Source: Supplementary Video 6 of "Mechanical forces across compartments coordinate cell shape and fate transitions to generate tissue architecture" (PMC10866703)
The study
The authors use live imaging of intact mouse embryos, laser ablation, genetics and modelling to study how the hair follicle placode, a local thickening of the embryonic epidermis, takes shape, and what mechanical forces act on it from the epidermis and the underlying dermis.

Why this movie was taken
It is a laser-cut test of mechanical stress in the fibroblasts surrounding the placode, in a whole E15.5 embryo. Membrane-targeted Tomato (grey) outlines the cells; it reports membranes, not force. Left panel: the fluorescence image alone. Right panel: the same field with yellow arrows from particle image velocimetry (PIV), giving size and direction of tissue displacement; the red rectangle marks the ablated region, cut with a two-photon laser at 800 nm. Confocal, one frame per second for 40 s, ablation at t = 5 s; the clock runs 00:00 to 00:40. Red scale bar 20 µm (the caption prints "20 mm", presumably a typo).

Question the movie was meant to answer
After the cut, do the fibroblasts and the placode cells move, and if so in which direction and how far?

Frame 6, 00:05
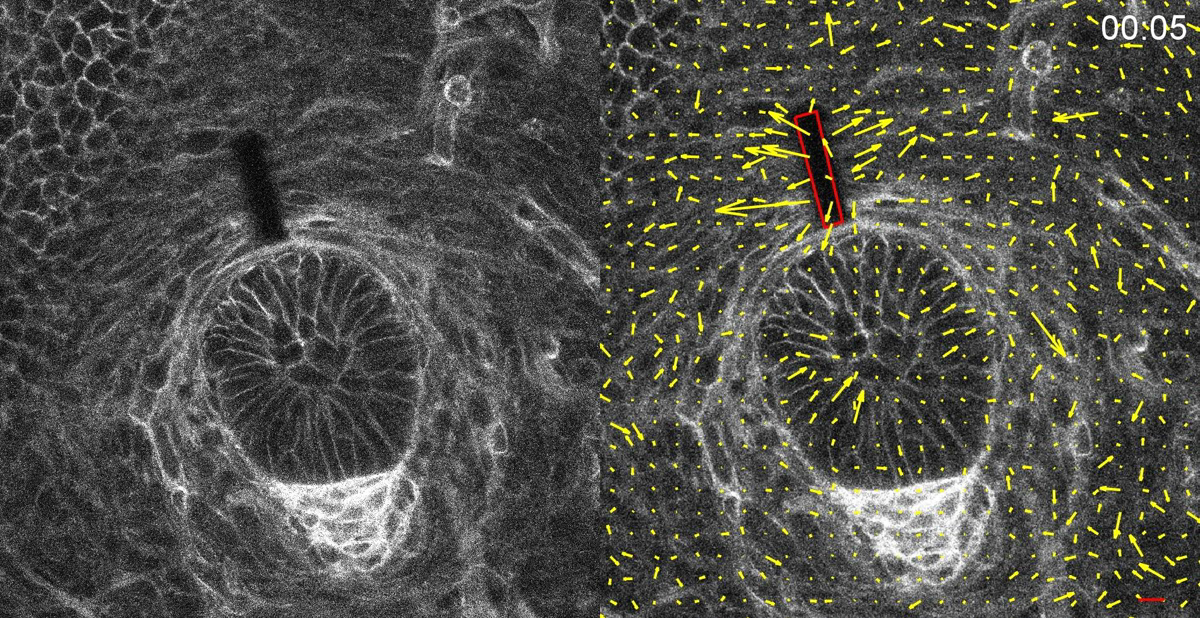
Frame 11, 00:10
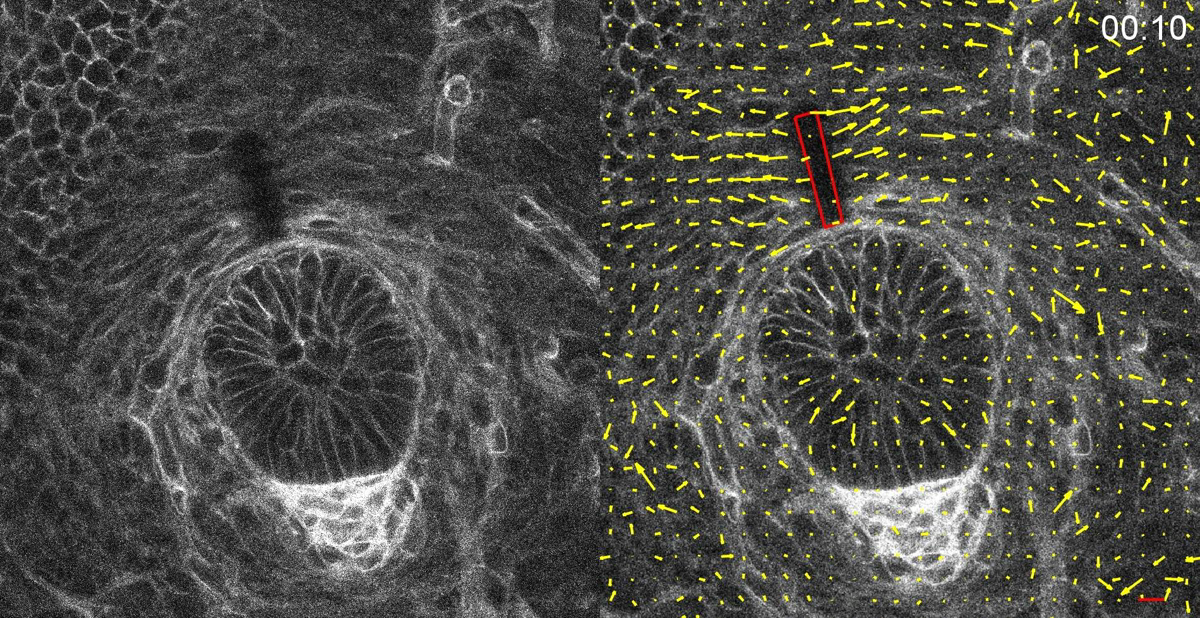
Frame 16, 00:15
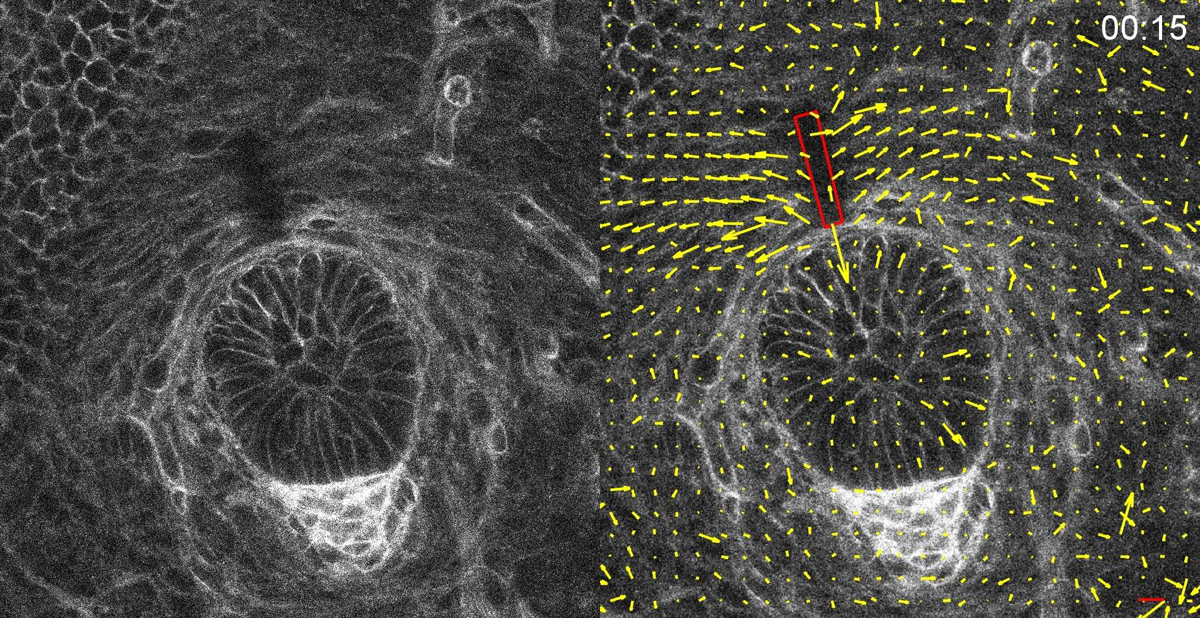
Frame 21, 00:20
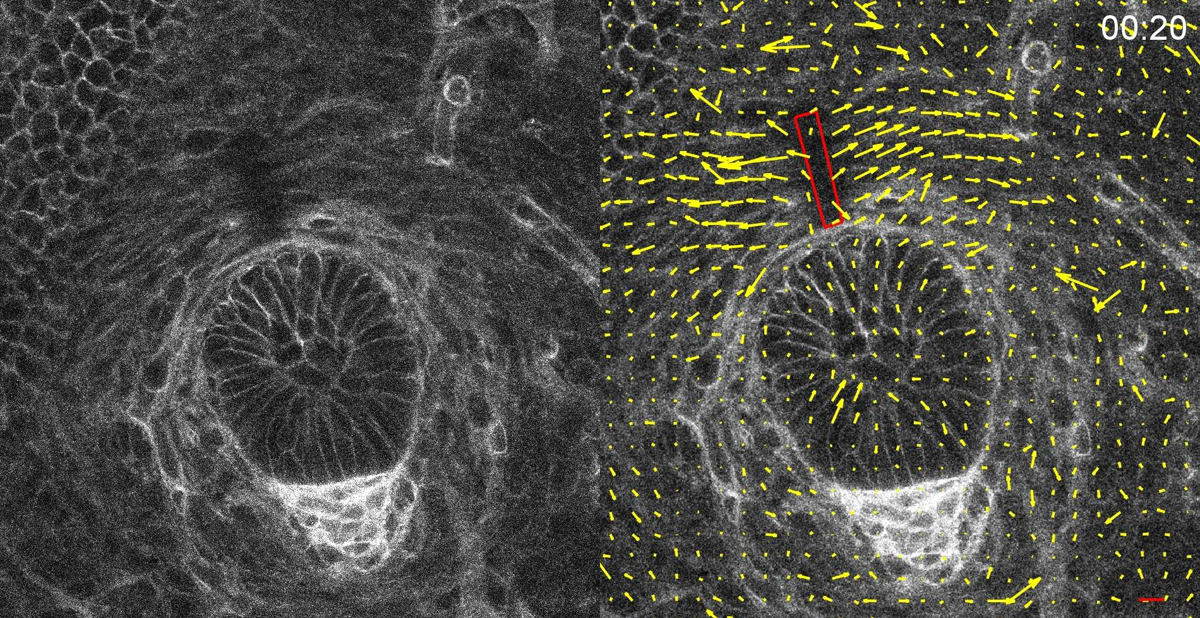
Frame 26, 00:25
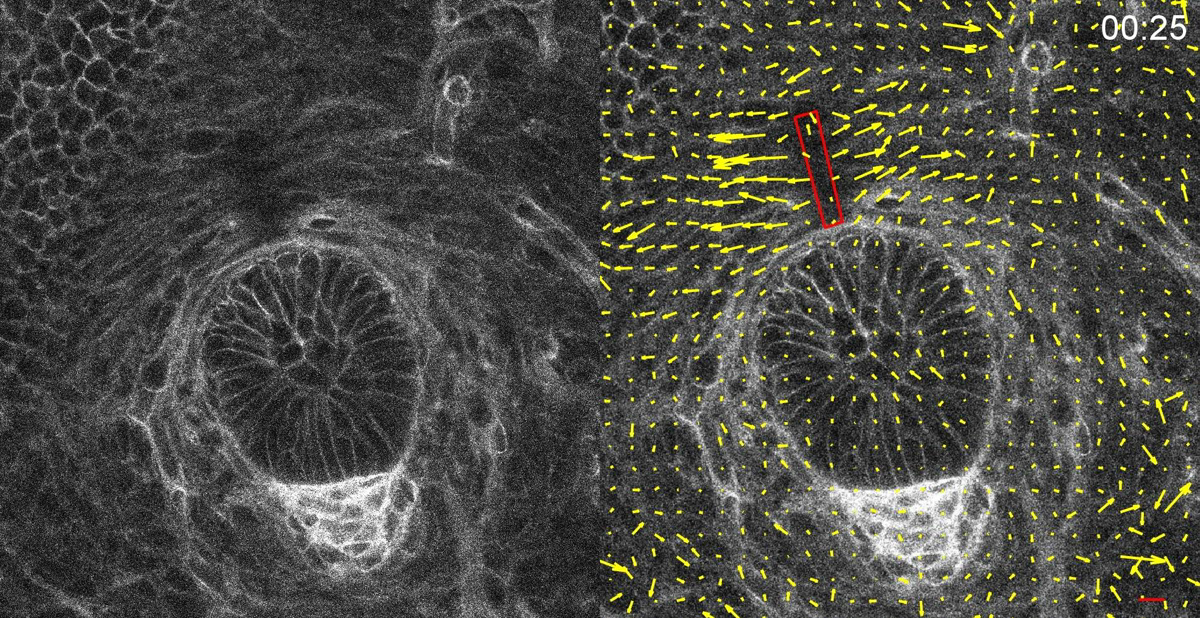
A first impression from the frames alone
Membrane label spreads back across the cut, suggesting that membrane still spans at least part of the strip. Seen: the sharp dark slot becomes a broad, shallow shadow over 35 s. It spreads sideways along the fibroblast layers much farther than the flanks move apart, and the earlier membrane pattern partly returns. Inference: bleached and unbleached Tomato mix by lateral diffusion, which needs membrane that is continuous, or quickly resealed, across the strip. The coherent recoil shows that something load-bearing was released. The laser may therefore have cut cytoskeleton, adhesions or matrix while leaving many plasma membranes intact, so the tension-bearing element need not be whole fibroblasts. Signal from slightly above or below the plane could imitate the recovery.

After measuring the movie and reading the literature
Membrane dye refills the laser-cut strip sideways
In the one movie of cut fibroblasts around a hair placode, the dark strip is not an empty gap: membrane label spreads back into it along the fibroblast layers within seconds, so much of the darkness is bleaching, but the movie cannot tell whether any cell's membrane still crosses the cut.

What cannot be tested here comes first. No movie carries a dye-entry, bleach-only or depth control, and only one fibroblast cut is supplied. Whether membranes survived the cut is therefore open.

The movie asks whether fibroblasts ringing a placode are under tension. They recoil, but the black strip that looks like the wound is largely something else. At the cut, membrane signal in the strip falls to about a tenth, then climbs to just over half in 35 s, while tissue alongside darkens. Blur grows from 6.6 to about 22 px along the layers and far less across them. A 2D fit gives 7.4 px2/s along and about 0.1 across; along exceeds across in all four overlapping sub-regions, though the upper half shows some cross-layer spread (1.4). The same fit recovered planted isotropic, anisotropic and in-place refill correctly in five of five simulations, and valid sham strips stay flat. Total missing signal is nearly constant, and pre-cut texture returns. Flanks part by only 4-5 px. For this cut, lateral mixing along membranes is the best reading. It is not a perfect one: the fitted rate falls with time and differs between bands, and fit error exceeds the simulated floor.

All four epithelial panels of Movies 4 and 5 also refill, and darkness reaches neighbouring shells. Their total deficit rose in three of four, so conservation did not repeat cleanly there.

The inference that membrane spans the cut goes too far. A symmetric strip refills equally from both sides, so nothing flows net across its midline. A perfect wall at the centre fits as well as none; walls beyond about +4 px fit worse. Meanwhile returning texture moves in opposite directions on either side of a narrow zone near the middle, about 5 px in all. Simulated steps reproduce this, a 16-px ramp does not, an 8-px ramp nearly does, and single bands are unreliable. Resealed severed cells, intact membranes over broken cytoskeleton or matrix, or a mixture all remain possible.

The paper's ablation text, Fig. 2, Extended Data Fig. 2, legends and retrieved review passages treat displacement only. The tension conclusion is not undermined. The nearest opened work describes fly tissue recoiling after near-infrared cuts without obvious membrane damage, partly from recovering signal. New here is one measured mouse-dermis case, and the point that such recovery cannot prove continuity.

Scale is uncertain: Movie 4's white and red bars disagree 2.5-fold, so diffusion is about 1 or about 5 um2/s. An off-centre bleach beside the cut, with a dye-entry marker, would decide.

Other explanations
For what happened to the membranes (cause untested): 
(a) severed along a narrow line, resealed, stumps refilling: about 45%. For: central wall is permitted and the membrane texture itself has a step. Against: the step lies at about +3 to +7 px, where a complete wall fits worse beyond about +4 px.
(b) membranes mostly continuous while cytoskeleton, adhesions or matrix broke: about 27%. For: off-centre wall disfavoured; precedent in fly. Against: the texture step, and no rupture marker.
(c) mixture by cell or depth: about 25%. For: bands differ.
For the refill itself: 
(d) light from another depth or refocusing as main cause: about 7%; simulated in-place refill at 0.02 per s is recovered as 0.019, real value 0.001, and deficit is conserved. A small contribution is possible.
(e) reversible dark state: under 3%, same evidence.
(f) flank motion or drift stretching the shadow: under 2%; 4-5 px opening against about 15 px sigma growth; sham strips flat.

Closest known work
Nearest opened: PMC9081377 (matching passages), Drosophila mesoderm invagination. Same: near-infrared fs cut, tissue recoil, and membrane damage judged absent partly because E-cadherin signal readily recovers; it cites Rauzi 2008 and Rauzi & Lenne 2015 for disrupting cortical actomyosin without rupturing plasma membrane (not opened). Different: tuned power, epithelium, no fitted anisotropic spread in the passages read. Left as new: a measured, layer-aligned, conserved refill in mouse embryonic dermis in 1 movie, and the demonstration that such a symmetric refill cannot prove continuity.
PMC7005178 (opened, matching passages): IR fs laser dissection and cauterisation; no fibroblast recovery found there.
PMC7263567 (opened, matching passages): UV cuts described as severing both membranes and cortex.
Not opened, search listings only: PMC6281678 (810-nm laser, FRAP of labelled 3T3 membrane), PMC4559901 (fs stress-fibre retraction).

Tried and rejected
Isotropic spread and uniform in-place recovery fitted worse, and simulations confirm the fit would have recognised either. Drift or flank motion too small. Offset 0, 8, 13 does not remove conservation. Refilling shadow alone does not create a displacement step. Barrier fits in laboratory and co-moving frames and in three bands could not decide membrane continuity; the co-moving correction did not improve the no-barrier fit. One sham strip discarded for overlapping the real strip. Epithelial total deficit rose in 3 of 4 panels, against clean conservation there; I did not resolve whether masks (broken rings in Movie 4), focus or bleaching geometry cause it.

